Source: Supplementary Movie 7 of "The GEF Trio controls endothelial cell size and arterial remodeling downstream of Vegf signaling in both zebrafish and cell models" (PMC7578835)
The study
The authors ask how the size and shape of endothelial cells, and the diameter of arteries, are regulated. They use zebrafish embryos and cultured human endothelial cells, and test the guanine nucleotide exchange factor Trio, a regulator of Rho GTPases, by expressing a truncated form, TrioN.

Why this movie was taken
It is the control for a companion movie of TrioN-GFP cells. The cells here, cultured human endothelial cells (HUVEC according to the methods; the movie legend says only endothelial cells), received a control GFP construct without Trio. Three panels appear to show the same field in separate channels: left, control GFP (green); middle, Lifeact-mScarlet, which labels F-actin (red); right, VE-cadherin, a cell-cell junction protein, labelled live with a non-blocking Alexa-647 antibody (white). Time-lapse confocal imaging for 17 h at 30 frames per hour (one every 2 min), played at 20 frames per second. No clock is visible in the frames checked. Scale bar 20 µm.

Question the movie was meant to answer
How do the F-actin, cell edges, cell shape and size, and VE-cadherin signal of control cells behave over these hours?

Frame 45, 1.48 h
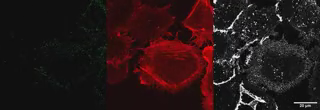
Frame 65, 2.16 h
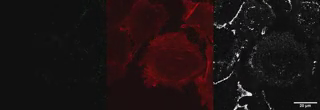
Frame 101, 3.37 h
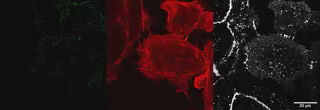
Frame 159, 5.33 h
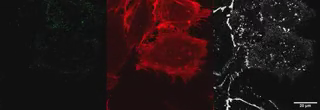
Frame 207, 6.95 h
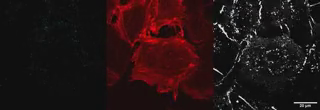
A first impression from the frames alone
Diffuse VE-cadherin stipple marks the unattached side of the cell and fades as junctions surround it. Seen in frames: at 1.5-2 h the mostly unattached cell has a stippled annulus around nearly its whole edge. Later the diffuse signal is confined mainly to lamellae facing a gap or a new contact (right and upper-right corner at 10.6-11.6 h, upper edge at 12.6-12.8 h, lower edge at 12.8-13.1 h). After about 15 h, with borders on nearly every side, little remains outside the lines and internal puncta. Inference: free membrane may hold a VE-cadherin pool that is drawn into junctions or internalised when a neighbour attaches, so stipple polarity could show which edge is free. Alternatives are that thin lamellae lie better in the focal plane, or that antibody reaches free membrane more easily.

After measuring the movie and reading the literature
Junction-protein speckle fades as a cell is enclosed
In two filmed blood-vessel cells (2 of 2), the faint surface speckle of the junction protein VE-cadherin fell by about half or more, relative to actin signal, around the time junction lines closed in, but it marked the unattached side in only one of the two cells and only for about three hours.

Endothelial cells carry VE-cadherin in junction lines, in internal puncta and as a faint surface stipple. The first reader proposed that the stipple marks the unattached side and fades as neighbours attach. The decisive tests (membrane dye, photoconversion, z-stacks) cannot be run on these movies, so cause and destination remain untested.

The stipple is real. In the first hours it is a ring outside the actin arcs, over the lamella. Rim stipple flickers with Lifeact frame by frame (r=0.77-0.96 to frame 391), so focus or gain affects it.

It does not reliably point to the free side. Before 5.4 h free sectors were dimmer than attached ones, if anything (r=-0.34), and the same was true at first in the TrioN movie. Only from 9.7 to 12.6 h were free sectors brighter, 1.5-2.3-fold in 6/6 frames; dividing by Lifeact left 1.10-1.53, and a deeper band left nothing. A new free lamella at frame 207 was dim, and three free edges of dim neighbours were near the floor.

The fade is firmer, in 2 of 2 cells. In the main cell rim VE/Lifeact fell from 0.175 to 0.067 between frames 391 and 417, with Lifeact level and line coverage raised from 0.28 to 0.80 over the preceding 2.4 h; altered bands and jittered outlines keep the fall. In the TrioN cell it fell from 0.51 to 0.27 between 2.7 and 4.4 h as coverage rose from 0.23 to 0.52. Different clock times argue against label ageing alone.

The link to individual edges is mixed. At first 6/6 sectors that gained a line fell, but so did 4/5 that did not. Later, 7/8 gaining sectors were low against 1/4 of the others (rho=-0.68, best of only 16 rotations). In the TrioN cell stipple stayed low at 5.4 h although coverage had returned to 0.38. Some stipple left with a retracting lamella. Earlier, the ratio also declined slowly and dipped at frame 207 without enclosure.

The likeliest reading is ordinary: dispersed VE-cadherin on lamellar membrane gives way to junctional and internal pools. The paper's Supplementary Fig. 9f,i shows stippled early and clean late stills but marks only junctions; no passage I read describes it. Methods do not say whether these movies are single planes or projections. Diffuse VE-cadherin in lamellae that precedes junctions is known (PMC7815704; PMC6119192), as is uptake of this antibody (PMC4947187). Only the timing near enclosure, in two cells, is left as new.

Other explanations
1. Thickness/focus/projection alone (22%): explains flicker coupling (r=0.77-0.96) and much of the mid-movie contrast, where Lifeact is also higher. Methods mention both z-stacks and maximum projections for cultured cells without saying which applies to these movies, so a single thin slice is not established. Against: late bottom lobes at Lifeact 58-91 have VE 5-8, versus 14 at Lifeact 63-71 in frames 330-375. Lifeact is not a membrane marker.
2. Antibody uptake with time (13%): for, core puncta fraction rises from about 0 to 0.15 by frame 330, slow early decline of the ratio, same label endocytosed within 2 h in HUVEC (PMC4947187), and Movie 6 does not recover when coverage drops. Against: abrupt fall in the main movie without a lasting step in puncta; different clock times.
3. VE-cadherin plaque where lamellae overlap a neighbour (7%): the frame 370-381 corner lies between two line sets. Against: the first ring surrounds nearly the whole cell. VE-cadherin lines through Lifeact-dark areas show unlabelled cells there, so 'free' is uncertain.
4. Better antibody access to free membrane (3%): no free-side excess early in either cell.

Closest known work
Nearest: PMC7815704 (opened, passages; review): VE-cadherin diffuses freely in membrane, forms plaques where lamellipodia overlap a neighbour, then clusters into junctions on retraction. Same: dispersed lamellar VE-cadherin replaced by lines. Differs: overlap zones between attached cells.
PMC6119192 (opened, passages): zebrafish junction-based lamellipodia hold diffuse VE-cadherin before a new junction forms at their front. Same kind; minutes, in vivo.
PMC5738342 (opened, passages): plaques integrate into contacts. No free-surface pool followed.
PMC4947187 (opened, passages): same 55-7H1-Alexa 647 label internalised in HUVEC within 2 h.
PMC4015342 (opened, passages): sub-confluent HUVEC have discontinuous contact VE-cadherin, later a thick zipper; static.
PMC6510885 (opened, passages): surface VE-cadherin endocytosis and recycling.
Left as new: only the timing, a fall over about 1-2 h near enclosure in 2 of 2 cells.

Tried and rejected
Cannot be run here: membrane-dye normalisation, photoconversion, z-stack. Free-side marking as a general rule: rejected under all five band/threshold settings for the early and late periods. Edge-specific loss at the moment of the fall: not supported (rho=-0.34, 3/16 rotations). Spliced or repeated frames: none in red or VE; one near-identical pair in the almost empty green channel. Whole-field dimming: background outside the cell shows no matching lasting fall. Using dark Lifeact as 'gap': rejected, VE-cadherin lines run through dark areas. Return of stipple beside a reopened gap in Movie 6: 8 to 11 and 10 grey levels, inconclusive.

